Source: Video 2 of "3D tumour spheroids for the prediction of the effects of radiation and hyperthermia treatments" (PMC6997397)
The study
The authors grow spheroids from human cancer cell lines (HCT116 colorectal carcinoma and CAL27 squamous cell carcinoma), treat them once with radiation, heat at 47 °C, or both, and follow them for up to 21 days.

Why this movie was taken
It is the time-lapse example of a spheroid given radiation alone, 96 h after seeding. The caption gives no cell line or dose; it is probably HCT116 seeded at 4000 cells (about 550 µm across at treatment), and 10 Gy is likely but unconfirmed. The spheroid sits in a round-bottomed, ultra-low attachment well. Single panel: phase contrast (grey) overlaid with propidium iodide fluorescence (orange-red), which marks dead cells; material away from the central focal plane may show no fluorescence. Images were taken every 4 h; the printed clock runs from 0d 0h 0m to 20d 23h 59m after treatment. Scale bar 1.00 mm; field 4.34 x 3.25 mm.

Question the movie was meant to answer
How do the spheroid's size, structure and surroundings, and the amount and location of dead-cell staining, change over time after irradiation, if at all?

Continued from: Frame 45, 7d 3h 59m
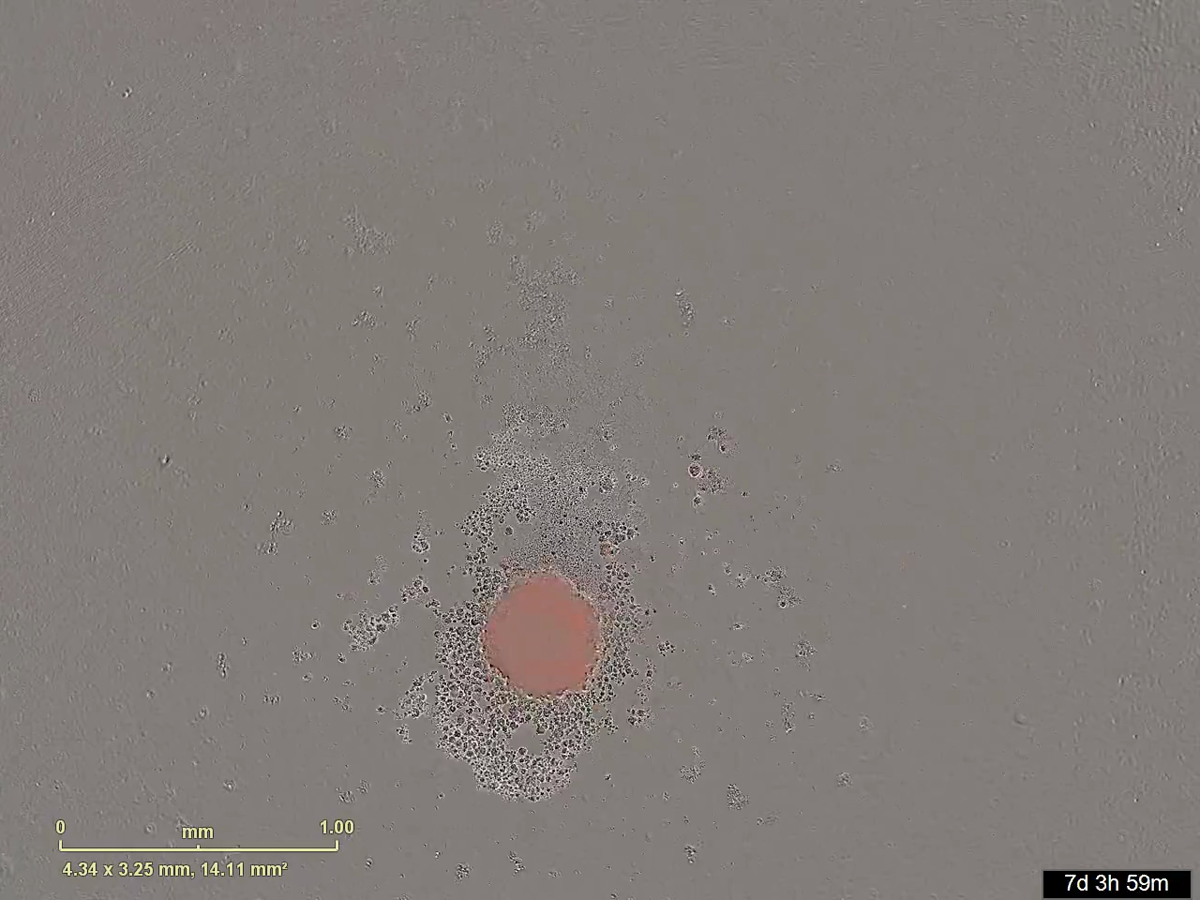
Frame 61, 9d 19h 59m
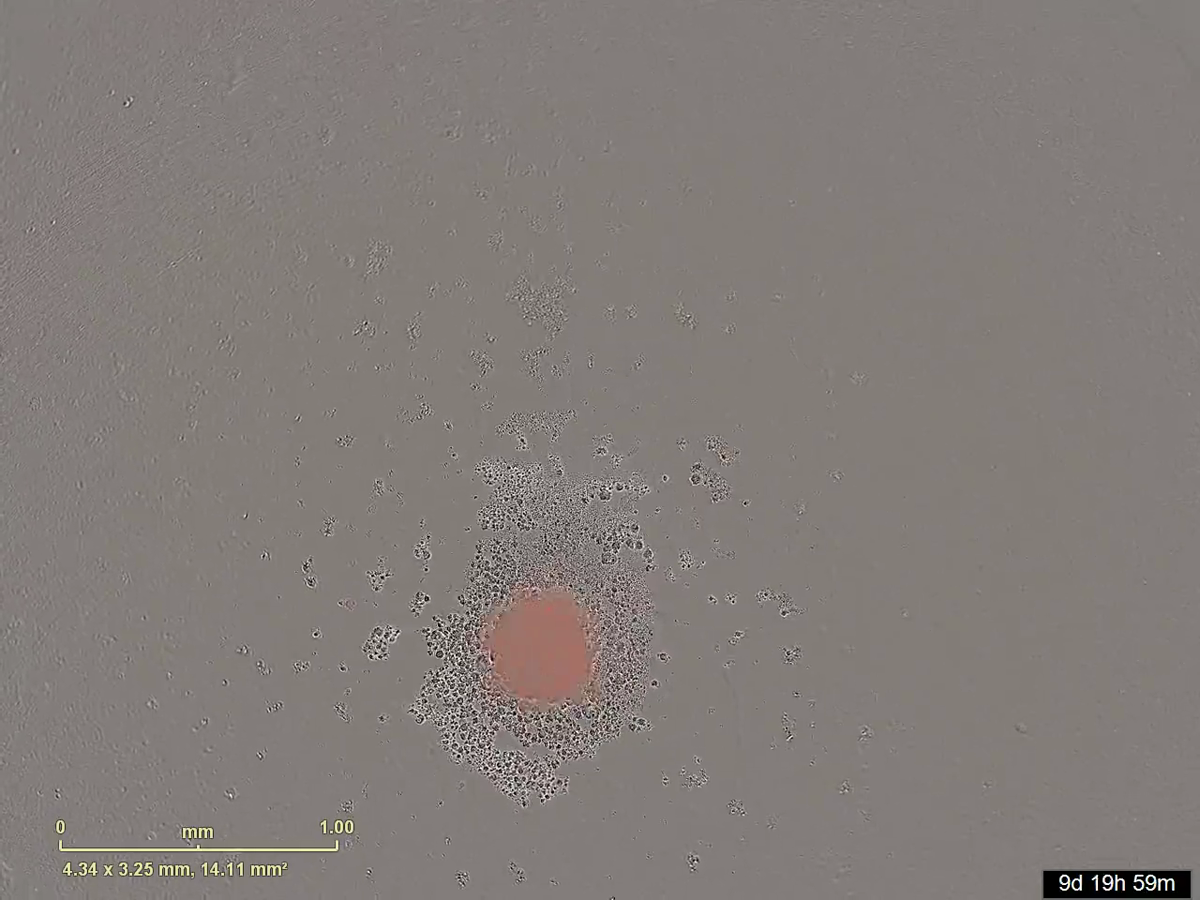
The spheroid is still losing material, with no sign of regrowth. Its stained core narrows steadily through the interval, from about 0.41–0.42 to 0.37–0.40 mm, while its edge turns more ragged. Rim cells are probably still detaching as delayed radiation death continues, though settled cells masking the edge could exaggerate the shrinkage. Propidium iodide in the core brightens slightly as it narrows, which fits dead cells packing closer or further rupture, but dye access could also contribute.

Round cells and granules fill the thinly covered flank within about 12 h, leaving a nearly complete collar around the core. After that, the collar's extent hardly changes and its outer parts thin slightly. Settling probably explains the quick filling; the stable extent gives no sign of a large second release, and cells lost from the core later must be few or join the collar close by. Propidium iodide faintly tints the collar nearest the core, so some of these cells are dead.

Several loose clumps have drawn into tighter, rounder clusters without clearly enlarging. That could mean surviving cells are re-adhering, or sticky debris is packing together. Staining in one nearby shed cell fades, more probably from DNA breakdown or focus than recovery.

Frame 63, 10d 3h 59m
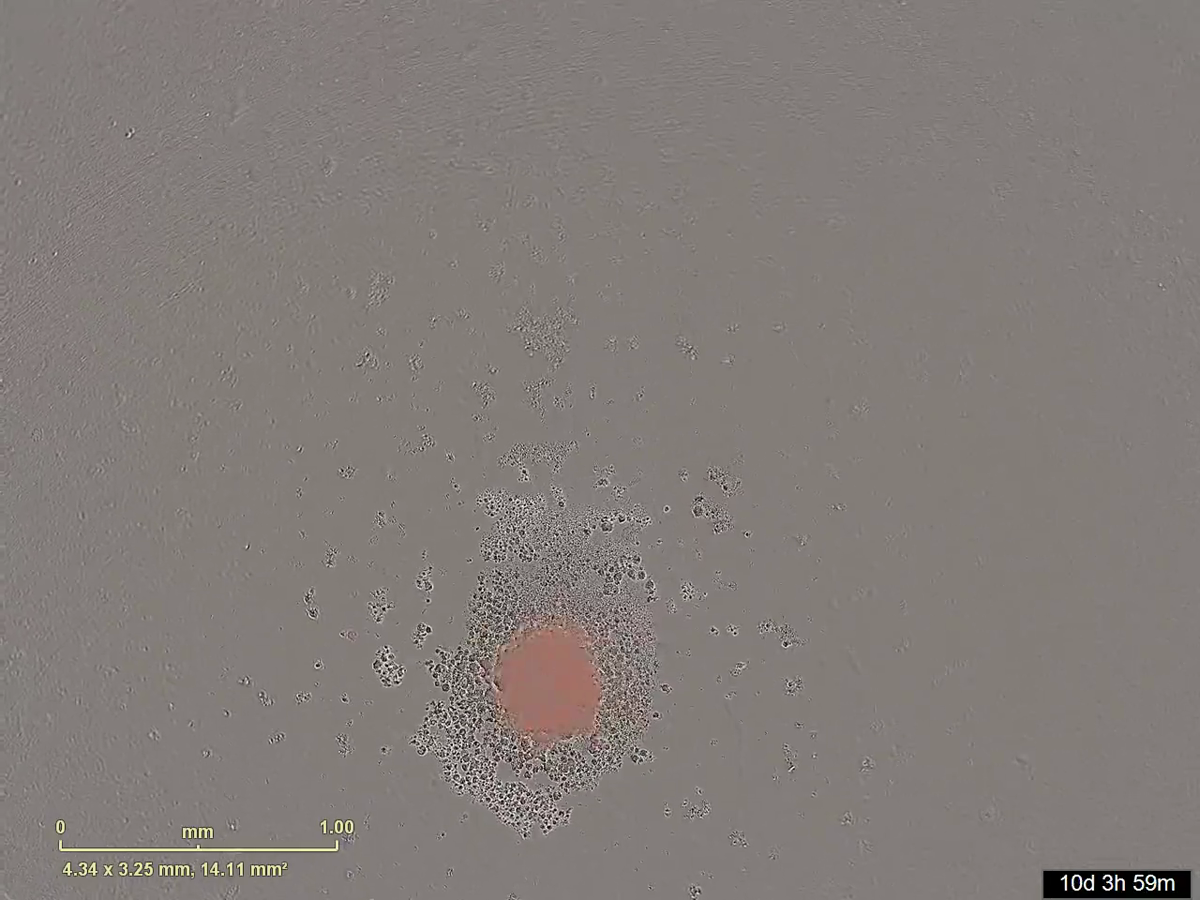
The spheroid core is holding together rather than measurably shrinking or regrowing over these eight hours. It measures about 0.38 by 0.43 mm, within the error of the last measurement. Its outline first lengthens and roughens, then becomes more compact. This is too quick and too small for growth or tissue loss; the core has more likely turned slightly, or loose cells have shifted off its edge. The shape of the edge at one time point is therefore a weaker guide to loss than the trend in width over days.

The collar of shed cells keeps its arrangement, including the gap beside the core, so there is no new burst of shedding. Propidium iodide now picks out more distinct flecks in one flank of the collar, suggesting that some cells there are rupturing, though focus could sharpen them. Faint staining in a distant clump disappears just as the field shifts; since video coding can hold or drop such weak colour at a shift, its timing says little about the cells. The whole cell field has moved by about 0.1 mm, which is not migration.

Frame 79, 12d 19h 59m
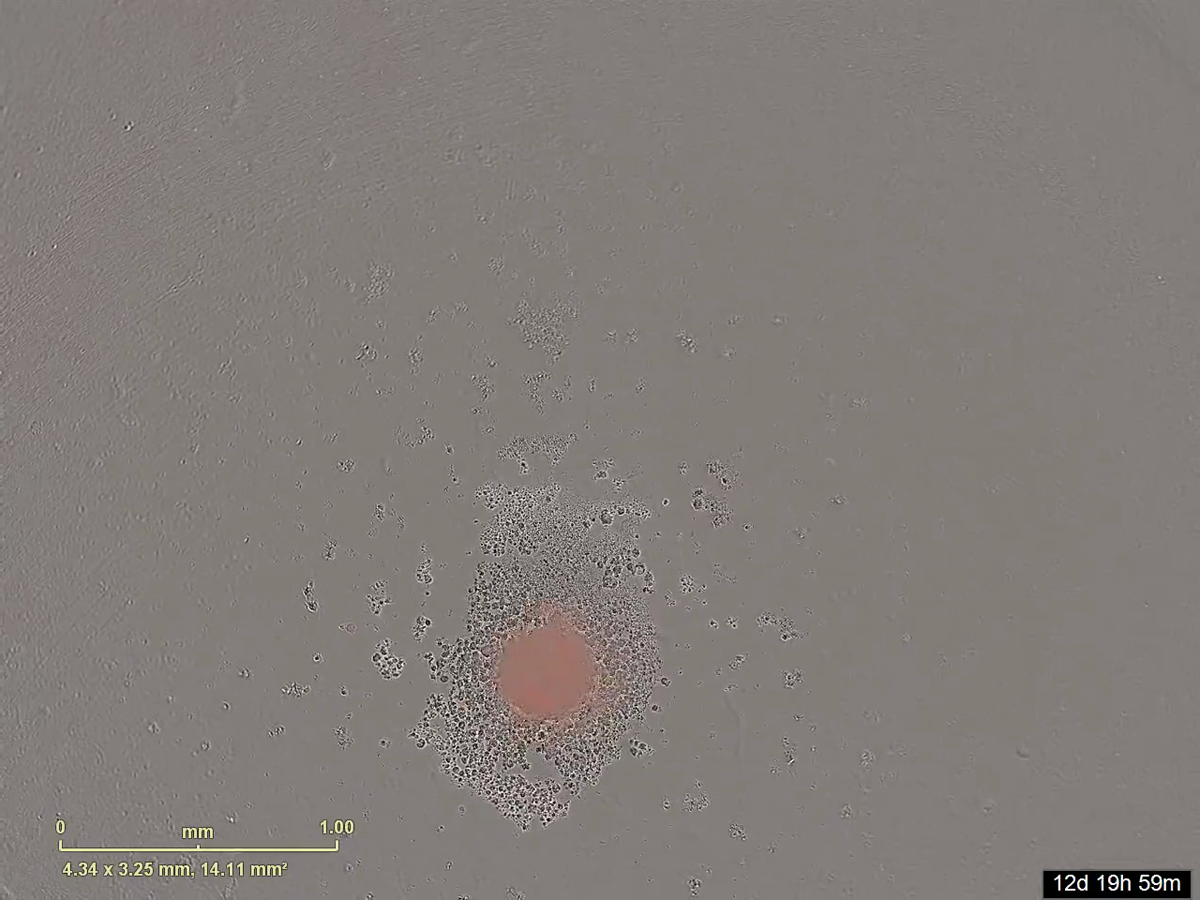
The spheroid's stained core is still eroding slowly, and its surface now looks frayed. The dense core narrows gradually from about 0.38 by 0.42 mm to about 0.35 mm over the whole interval. Its rim stays fairly distinct for most of that time and blurs into a fuzzy fringe of round cells, many tinted by propidium iodide, only in the last half day. Loose cells fill much of the space next to the core while the collar's outer outline hardly moves, which favours local loss from the core's surface over fresh settling from the well.

The core's remaining cell contacts and matrix are probably weakening as dead cells break down. The gradual narrowing is the stronger evidence for this. The late fringe is weaker evidence: the surrounding cells stay sharp, so focus alone is unlikely to explain it, but loose cells overlying the core or a slight turn could produce it and exaggerate the shrinkage. Isolated clumps keep their size and place, so neither they nor the core show outgrowth from survivors.

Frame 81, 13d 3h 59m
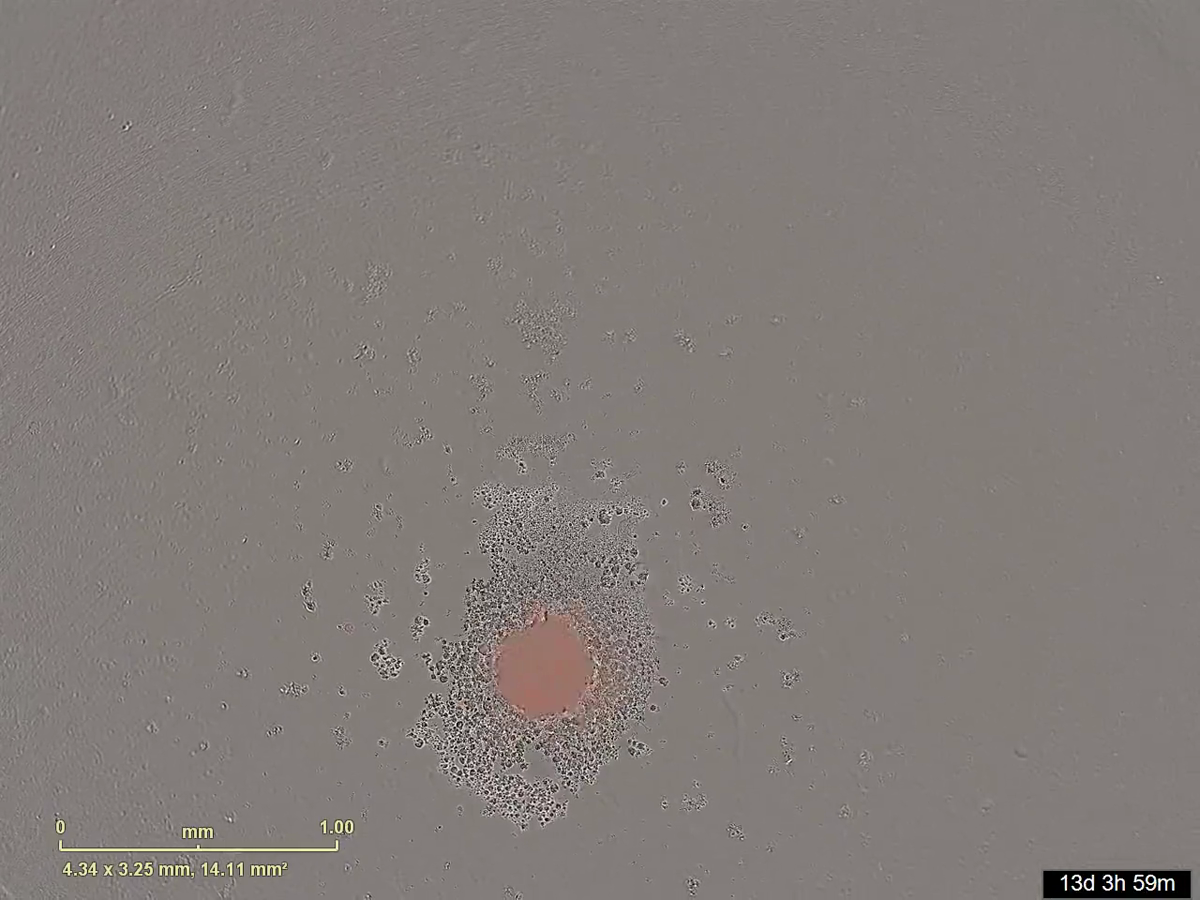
The spheroid's remaining core is holding together at about 0.35 mm, so these eight hours bring neither regrowth nor measurable shrinkage. Its fuzzy fringe sharpens stepwise into a distinct, slightly notched rim, with a few ragged, dye-stained tabs still attached on one side. A cohesive edge is unlikely to rebuild itself this fast in a mass so heavily marked by propidium iodide. More probably, loosened dead cells slid off or settled away from the rim and exposed firmer material beneath, or a small focus or orientation change now cuts the core at its true edge. The tabs suggest that patches are still working loose.

The collar and isolated clumps nearly keep their outlines, which argues against a new burst of shedding. Propidium iodide still marks scattered flecks in the collar close to the core, so ruptured cells persist there, while unstained cells remain of uncertain viability.

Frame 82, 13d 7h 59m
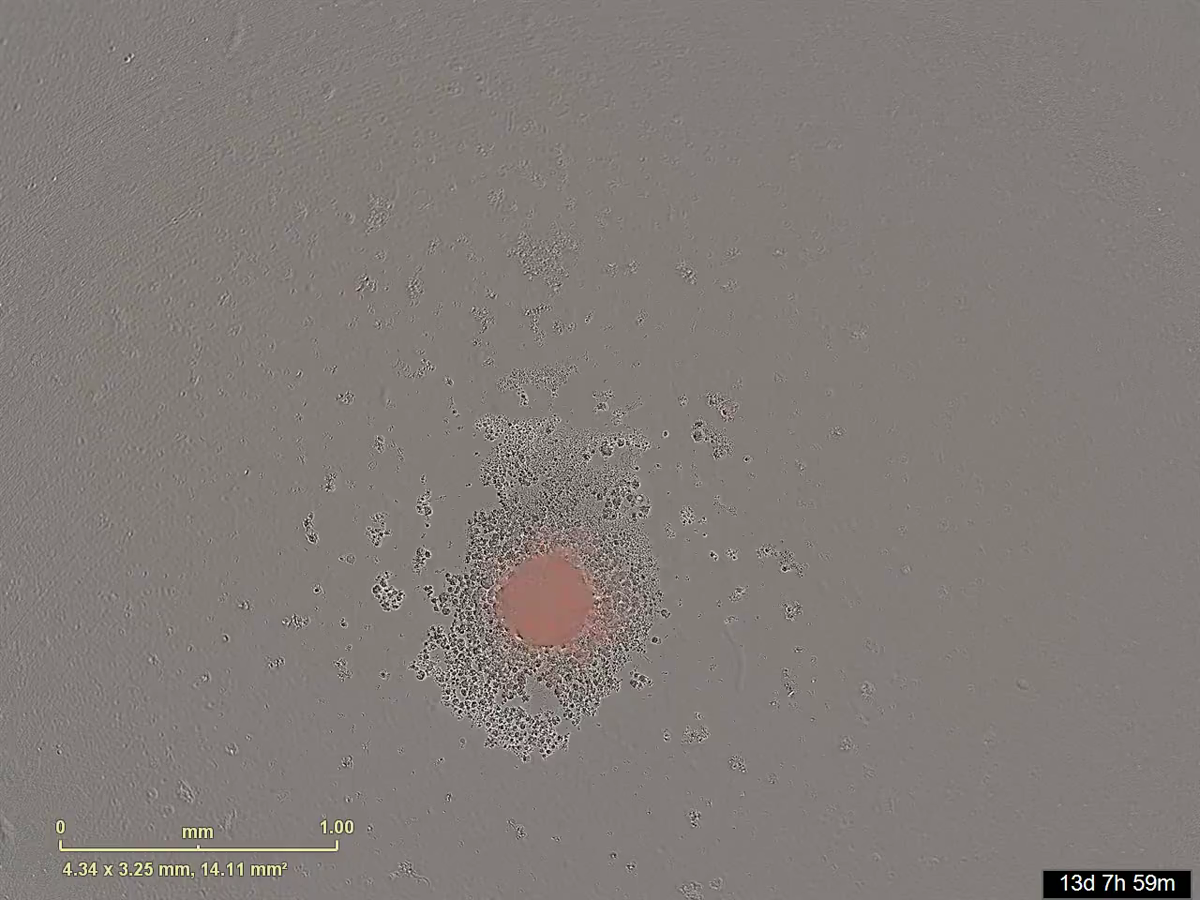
The spheroid's core stays cohesive at about 0.35 mm across, with no regrowth or measurable shrinkage, while its last ragged patches disappear from the edge. The stained tabs and shallow notch give way to a smoother, rounder rim, and propidium iodide now forms a hazier, broader tint among the collar cells next to it, most clearly where the tabs were and along one flank. Dead surface cells probably slid off and mixed into the inner collar, which fits the earlier suggestion that these patches were working loose. A slight turn of the core or a focus shift could also smooth the edge and blur the staining, so this is not proof of a new wave of membrane rupture.

The collar keeps its outline and the isolated clumps their size, so there is neither large-scale shedding nor outgrowth from any survivors. Core, collar and clumps shifted together by about 0.25 mm, which indicates a moved field rather than migration.

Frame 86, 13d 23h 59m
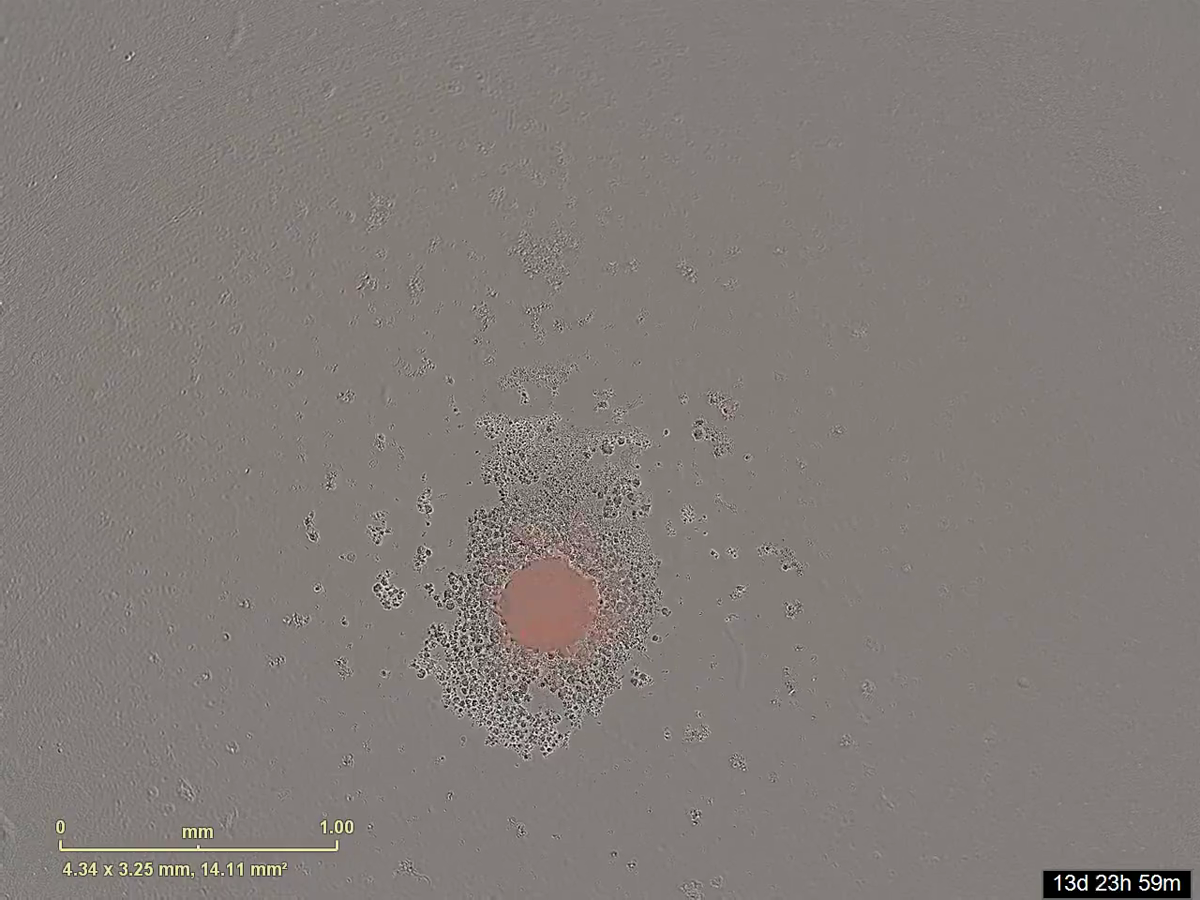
The spheroid's core is still cohesive and is not regrowing, but it continues to give up small patches of dead cells on one flank. Over these 16 hours, a ragged, propidium iodide-stained projection shows on that flank and then gives way to a rounder, clearer rim. Stained flecks in the adjoining collar now reach about 0.15 mm from the core rather than 0.1 mm, and they are more separate. Dead surface cells have probably slid off and dispersed among the shed cells. Membrane rupture in cells already in the collar could add to the signal, and the staining alone cannot separate the two.

The core stays about 0.35 mm wide, so this loss is too small to measure. This supports the earlier view of patch-by-patch surface loss, although a slight turn of the core could also change its edge. The collar's outline and the isolated clumps barely change, so there is no bulk shedding and no outgrowth from possible survivors.

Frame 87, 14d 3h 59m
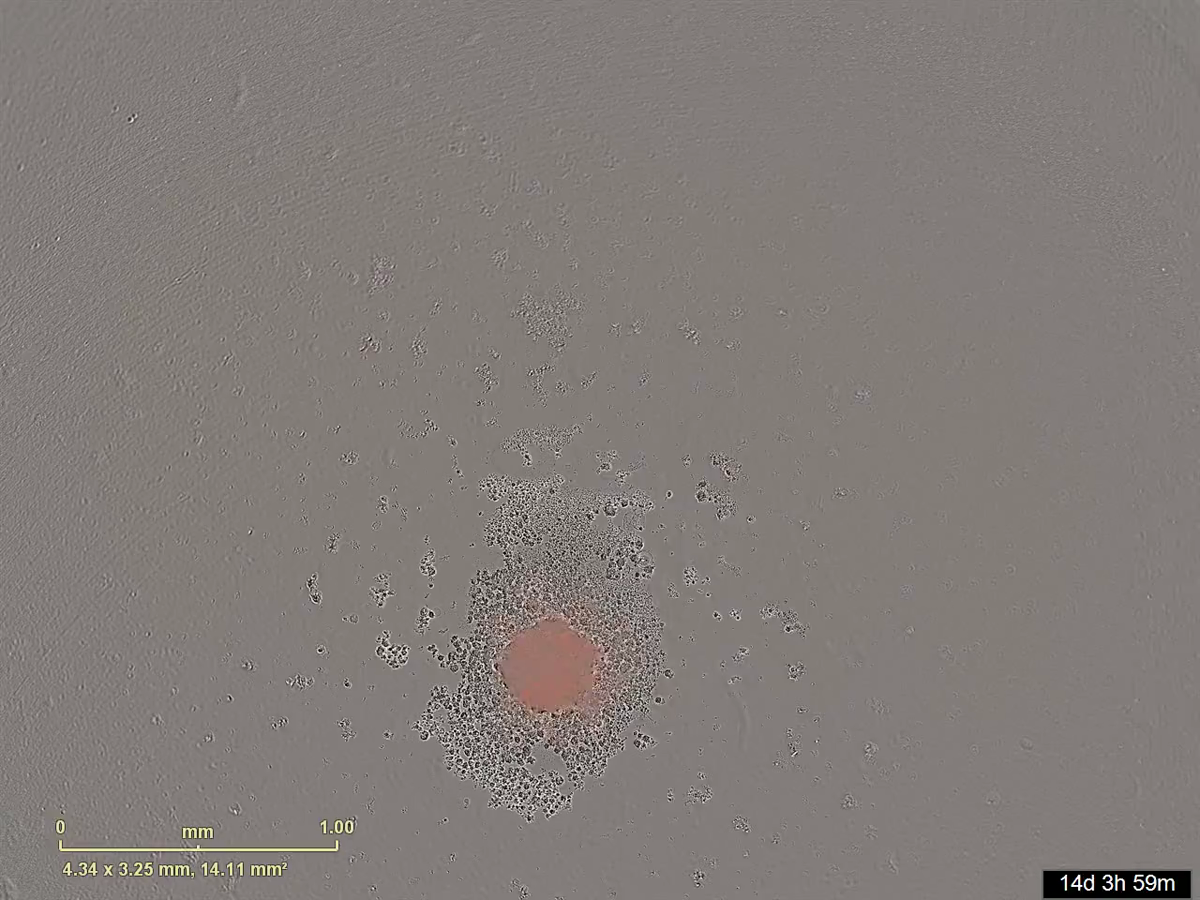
The spheroid's core neither regrows nor measurably shrinks over these four hours: it stays cohesive and about 0.35 mm wide. Its rim turns from rounded to slightly angular, with small corners where surface cells may be loosening again. The edge has now switched several times between smooth and uneven without a lasting loss of width, so my account of patches sliding off at each change was probably too confident; slight turning, overlying cells or focus could explain much of it.

Propidium iodide in the inner collar changes from separate patches to a more even haze around the core, still within about 0.15 mm. Dead cells therefore remain concentrated there, but blur could merge their signals, so this does not show new killing. Faint flecks in two distant clumps are no stronger than at 13d 8h, so they do not mark fresh rupture. Clumps and collar keep their outlines, showing no outgrowth, and everything shifts together by about 0.2 mm, a moved field.

